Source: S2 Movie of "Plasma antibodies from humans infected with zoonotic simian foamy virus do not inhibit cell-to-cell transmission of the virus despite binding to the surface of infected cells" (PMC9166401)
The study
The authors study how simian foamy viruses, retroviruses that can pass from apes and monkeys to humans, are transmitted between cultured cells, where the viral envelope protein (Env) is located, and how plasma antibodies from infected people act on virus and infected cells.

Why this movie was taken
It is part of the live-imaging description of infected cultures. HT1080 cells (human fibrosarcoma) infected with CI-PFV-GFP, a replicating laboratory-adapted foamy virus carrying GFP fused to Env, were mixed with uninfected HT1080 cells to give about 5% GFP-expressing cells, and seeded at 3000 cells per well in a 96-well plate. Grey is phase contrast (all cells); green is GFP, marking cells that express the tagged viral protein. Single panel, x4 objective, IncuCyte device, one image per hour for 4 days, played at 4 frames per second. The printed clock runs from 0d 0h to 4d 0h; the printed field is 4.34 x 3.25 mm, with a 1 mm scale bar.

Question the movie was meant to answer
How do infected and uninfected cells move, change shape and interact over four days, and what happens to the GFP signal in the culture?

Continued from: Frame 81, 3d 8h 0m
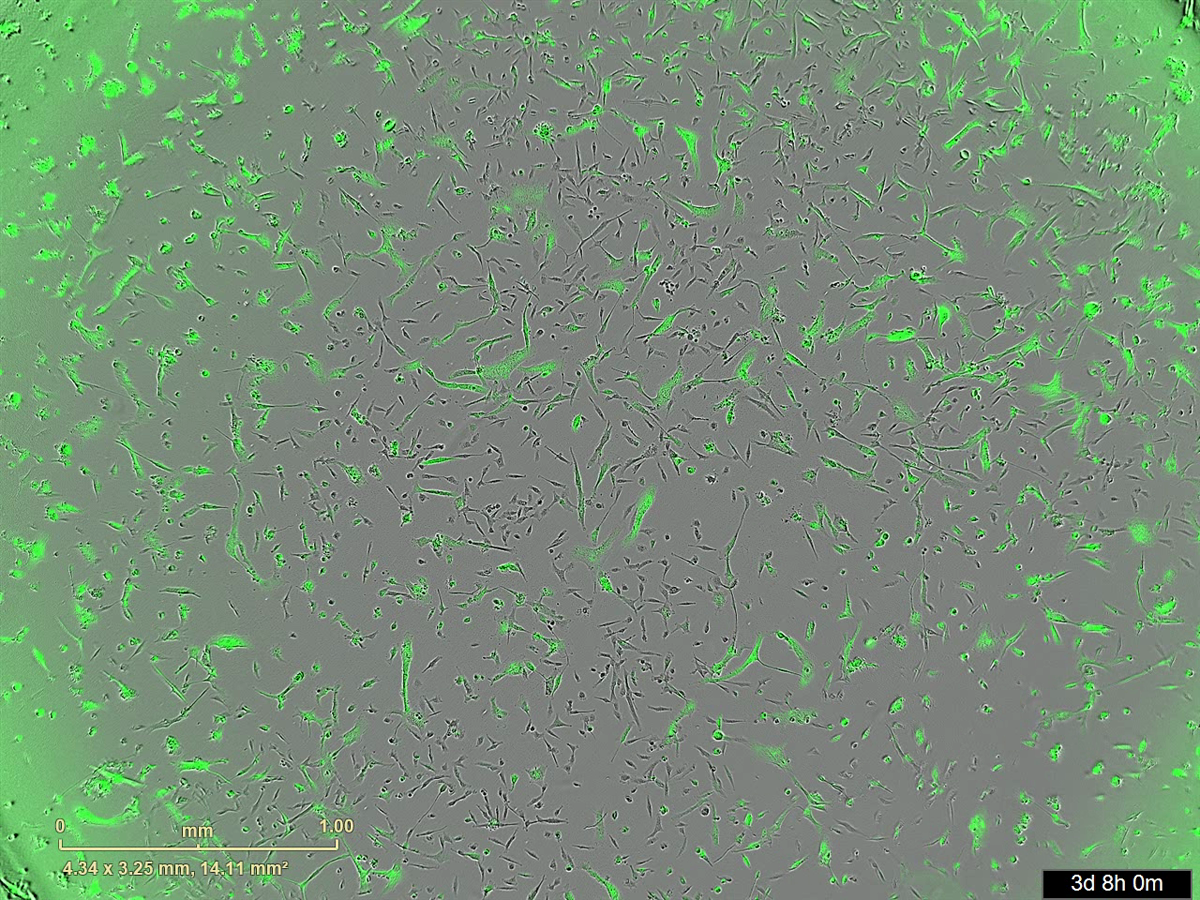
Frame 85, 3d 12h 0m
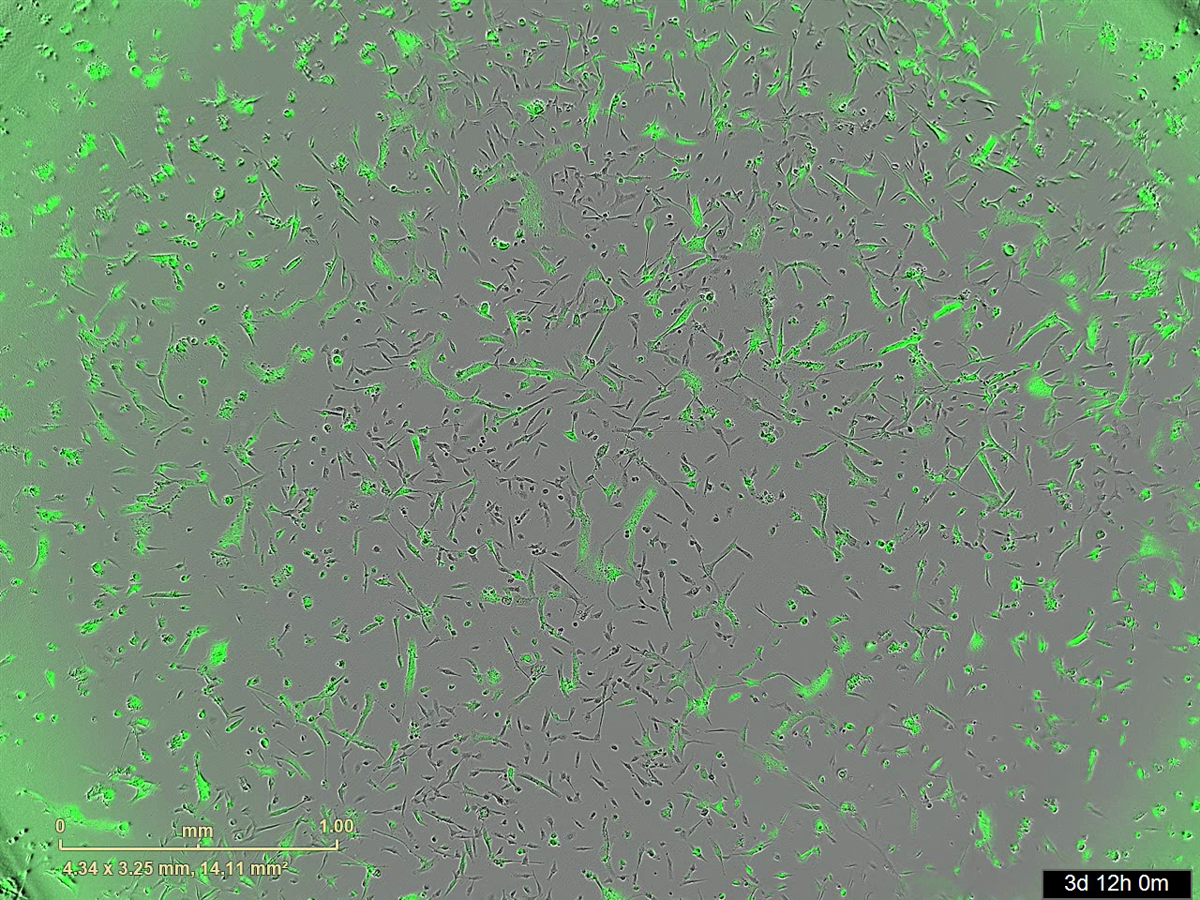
Some Env-GFP giants again recover from rounding, which for them points to a reversible loosening of grip rather than death. The roughly 60 µm sphere on the right becomes irregular by 81 h and is an upright rod over 100 µm long by 83–84 h, with no clear division. This makes early death unlikely for that cell and could reflect mitosis without cytokinesis, although its nuclei are unseen. The unstable giant of the neighbouring pair also respreads, ending as a rod close to its partner; they remain distinct. Recovery is not universal: the two lobed clumps beside the inert sphere have now stayed lobed for about eight hours.

The bright body left from the branched mass stays anchored, broadens to about 150 µm, then contracts to about 95 µm by 84 h. Left of centre, the granular sheet resolves into separate elongated bodies by 84 h, favouring overlap or incomplete merger. Near the well's centre, three Env-GFP bodies come together by 83–84 h, two long rods reaching down to a broad granular body between them; fusion is possible but unproven. Env-GFP has levelled off.

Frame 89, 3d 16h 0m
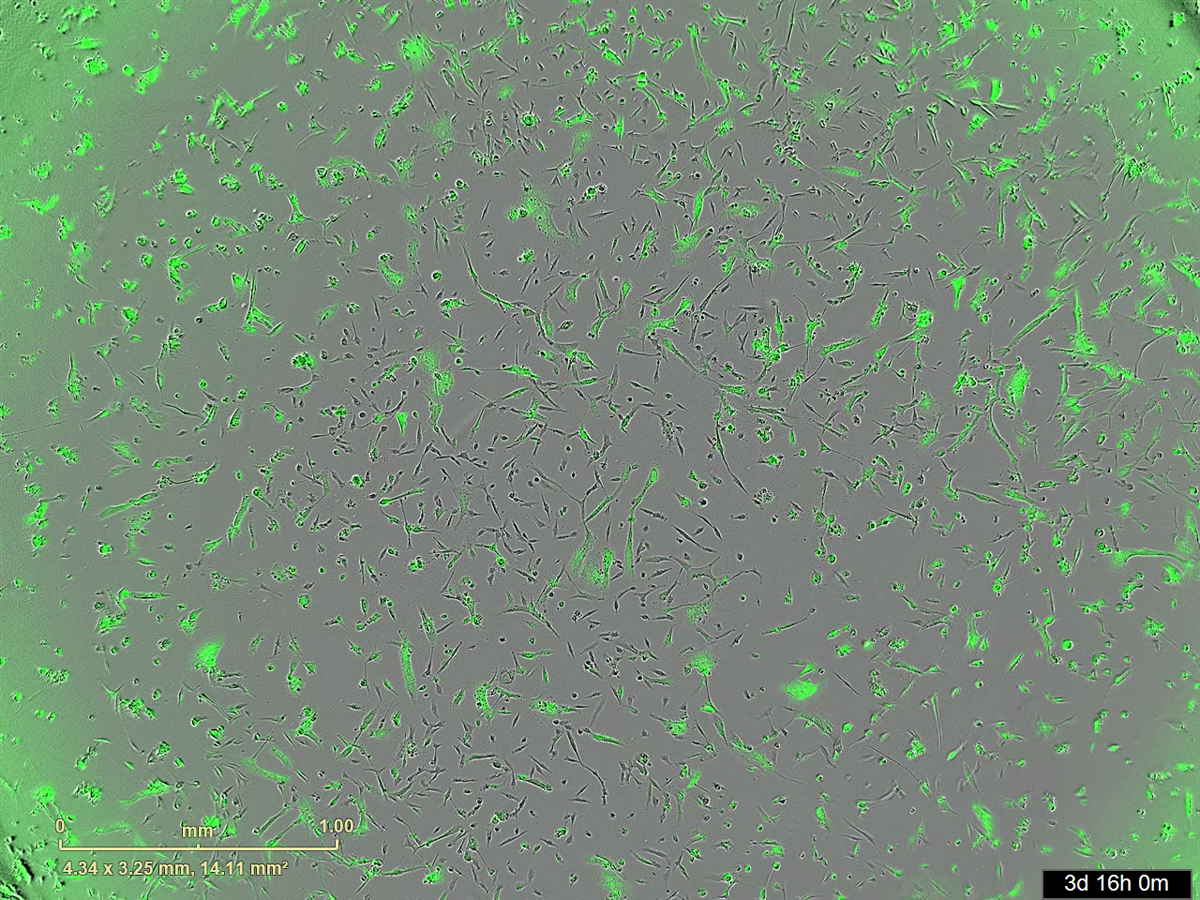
The Env-GFP giants keep rebuilding their shape through cycles of adhesion and contraction, which argues that large size and long infection have not disabled the cytoskeleton of these cells. On the right, the bright body left from the branched mass stretches sideways to about 180 µm at 85 h, still has a pointed arm at 87 h, then within an hour gathers into an upright oval about 150 µm long. Its trailing adhesions probably released together, allowing the cortex to pull it in.

The neighbouring pair still does not merge. One member turns upright and ends with a broad head and narrow tail, whereas the other shortens from 87 h to a lobed, rounded form about 70 µm wide. Since rounding has reversed in some giants and not in others, death cannot be inferred.

The contact near the well's centre comes apart: by 86 h the right rod stands clear of the granular body, and at 88 h two rods and the granular body lie side by side as three units. That encounter was therefore not a lasting fusion, although the left rod stays close to the granular body. Env-GFP stays level.

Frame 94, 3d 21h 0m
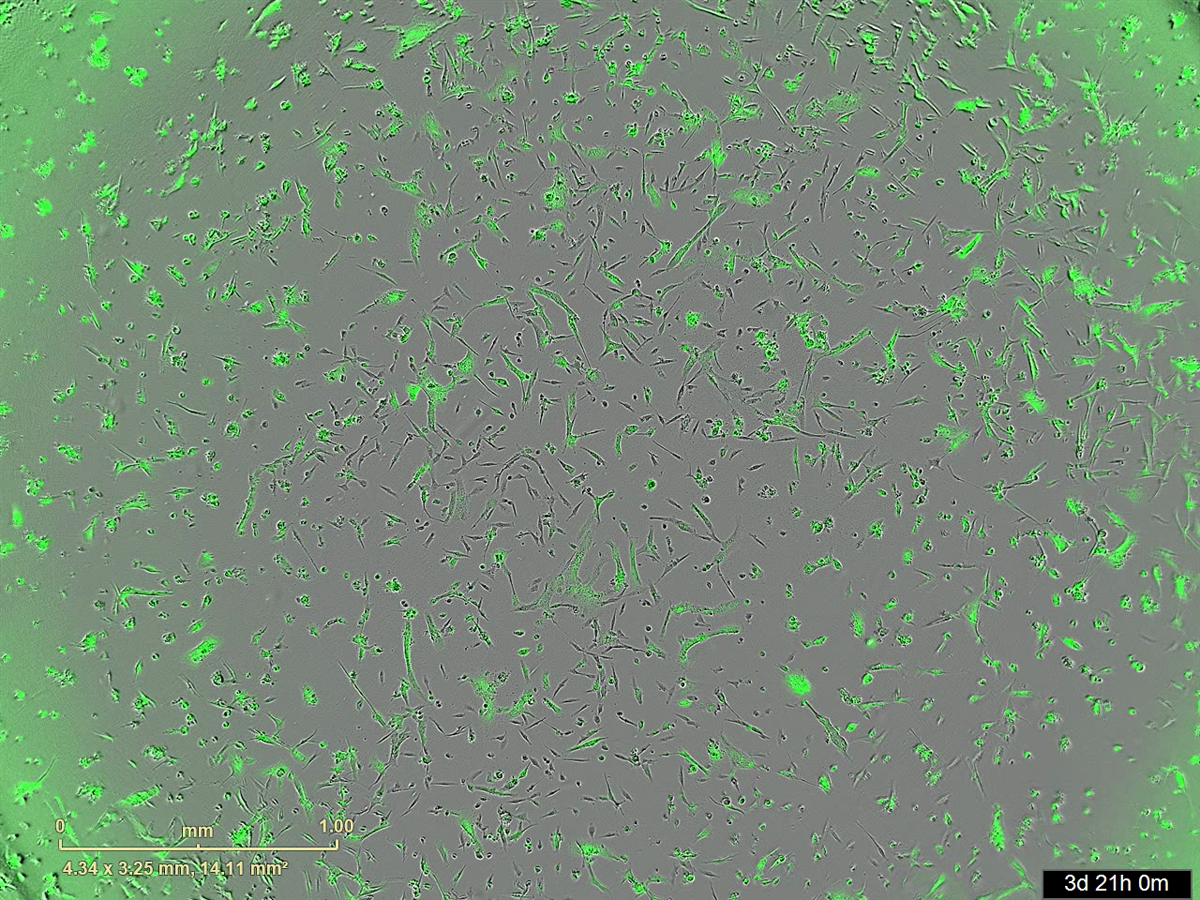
Traction divides two Env-GFP giants without mitotic rounding. Near the well's centre, the long right rod thins to a narrow waist by 89 h and by 90 h is two pieces; the upper moves away and the lower, about 150 µm long, stays put. On the right, the bright giant stretches lengthwise from about 150 µm to well over 200 µm by 91 h, narrows in its middle at 92 h, and by 93 h is a spindle nearly 150 µm long above a compact sheet about 90 µm across, linked by at most a faint strand. Opposing adhesions probably tore a thin cytoplasmic bridge each time; whether every piece holds a nucleus is unseen.

Beside the lower piece near the centre, the left rod and the granular body now look like one U-shaped granular sheet with a thicker right arm at 92–93 h. Pooled cytoplasm would explain it, but closely overlapping cells could too.

The neighbouring pair does not merge: the lobed member appears to respread into an oblique rod by 90 h while its upright partner moves away. The area carrying Env-GFP no longer grows.

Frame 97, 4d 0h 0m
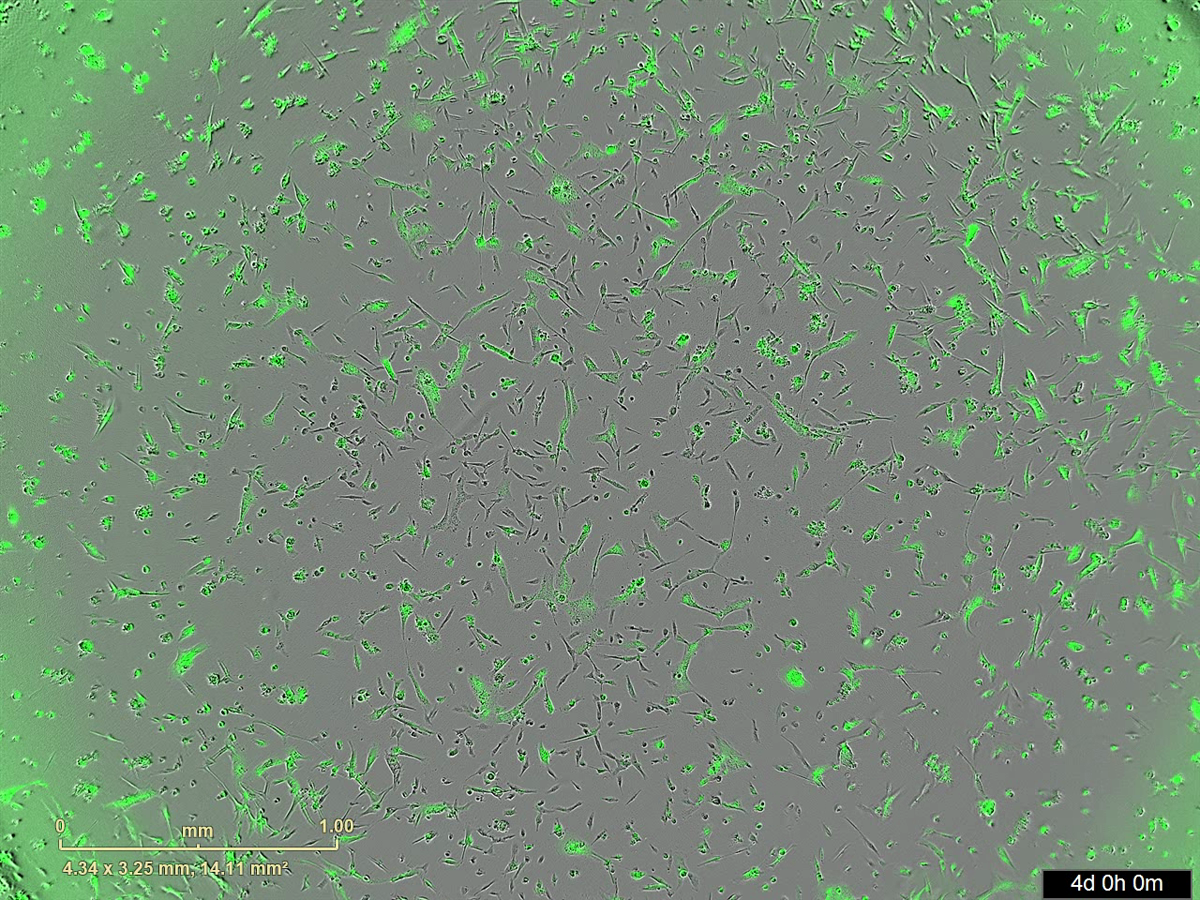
The culture ends with infection widespread but growth stopped. Env-GFP, first confined to scattered cells, now marks many cells of all sizes, though most small spindles still lack visible signal. Its area has fallen slightly since about 84 h and large positive patches have become fewer, as giants fragment, contract or die. Wide gaps remain: cell number rose nearly threefold by about 50 h but has been almost flat since about 68 h, whereas the uninfected HT1080 well of the same study goes on to fill the floor. Slower division, death and fusion could all hold numbers down; in HeLa cells the viral transactivator Tas alone inhibits proliferation (PMC8837258).

The suspected central fusion now looks weaker: from 94 h the U-shaped sheet comes apart, leaving a granular base, a separate thick upper body and the former right arm at some distance. Overlapping cells parting fits best, though fission of a syncytium is not excluded. On the right, the two pieces of the giant that split stay apart through 96 h.

Right of centre, Env-positive material gathers by 95 h and forms an arc about 300 µm long, plus a thin tail, by 96 h, so giants can still generate traction. Lower down, a bright 90 µm body rounds into a 70 µm sphere by 95 h and stays round, its fate open.

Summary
HT1080 cells in this culture both carry and receive virus. Infected cells make Env-GFP, and from other work Env mediates viral entry and can fuse neighbours. Over the first 13 h the cells attach, polarise and crawl, and Env expression does not prevent this. Env-GFP area is small at 1 h, rises about sixfold between 25 and 51–52 h... and more than twentyfold between 25 h and 77–84 h, then levels off and falls slightly by 96 h. New infection probably contributes alongside division and brightening of infected cells, because Env-GFP rises faster than cell number.

Cell number follows an ordinary course for about two days, rising nearly threefold by 50 h, then stalls from about 68 h. The uninfected HT1080 well of the same study keeps growing and is confluent by 96 h, so the infected culture stops growing well short of filling the floor.

Large Env-positive bodies, rare at the start, become common. Many are probably syncytia formed by fusion, but overlap, spreading and failed division remain alternatives. They stretch, contract, round up and often respread, so their adhesions and cytoskeleton still work. Most contacts end in separation, several giants are pulled into pieces, and some turn into lobed masses that do not respread and are probably dying.

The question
The movie answers much of it. Infected cells migrate and change shape (13 h onward), and Env-GFP goes from scattered cells (1 h) to many cells of all sizes, with a plateau from about 77–84 h, although most small spindles still lack visible signal. Interactions are less clear. The best case for fusion is left of centre, where two positive bodies touch at 29 h and are one from 30 h. More often positive cells touch and part, as beside the inert sphere (40–51 h and 73–76 h), left of centre (80–84 h) and near the centre (83–88 h). Fusion is likely in some giants but never proven, because membranes and nuclei are unresolved. Route of spread, share from new infection and death rate cannot be determined. The 0 h frame, obscured by probable condensation, gives no usable baseline.

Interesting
1. Env-positive giants split by traction. One nearly 400 µm long at 56 h is two spindles at 57 h; others lose a limb at 63–64 h or part into two at 89–90 h and 92–93 h. Fission could counter fusion and produce infected, possibly anucleate, fragments. Confidence is fairly high that single-looking bodies part, lower that each was one cell. Test with nuclear and membrane labels at higher magnification and myosin inhibition.

2. Rounding has two outcomes. Some giants respread without visible division (41–43 h, 70–74 h, 79–84 h), by mitosis without cytokinesis or a temporary loss of grip; others become immobile or lobed and do not recover (one from 34 h, two beside the inert sphere through at least 84 h). Confidence is high for both outcomes, low for mechanism. Test with histone, cell-cycle and caspase reporters, and mix two cytoplasmic dyes to score fusion separately.

3. Infected culture growth stalls from about 68 h while the uninfected well becomes confluent. Only part of the cells show Env-GFP, so the stall may involve cells with undetected infection, division arrest, death or fusion. From other work, foamy virus syncytia in human tumour cells lose viability over days (PMC8139661) and Tas inhibits proliferation of HeLa cells (PMC8837258). Confidence is high for the stall in this well, low for cause. Test with replicate wells, nuclear counts, a caspase reporter and a fusion-defective Env.

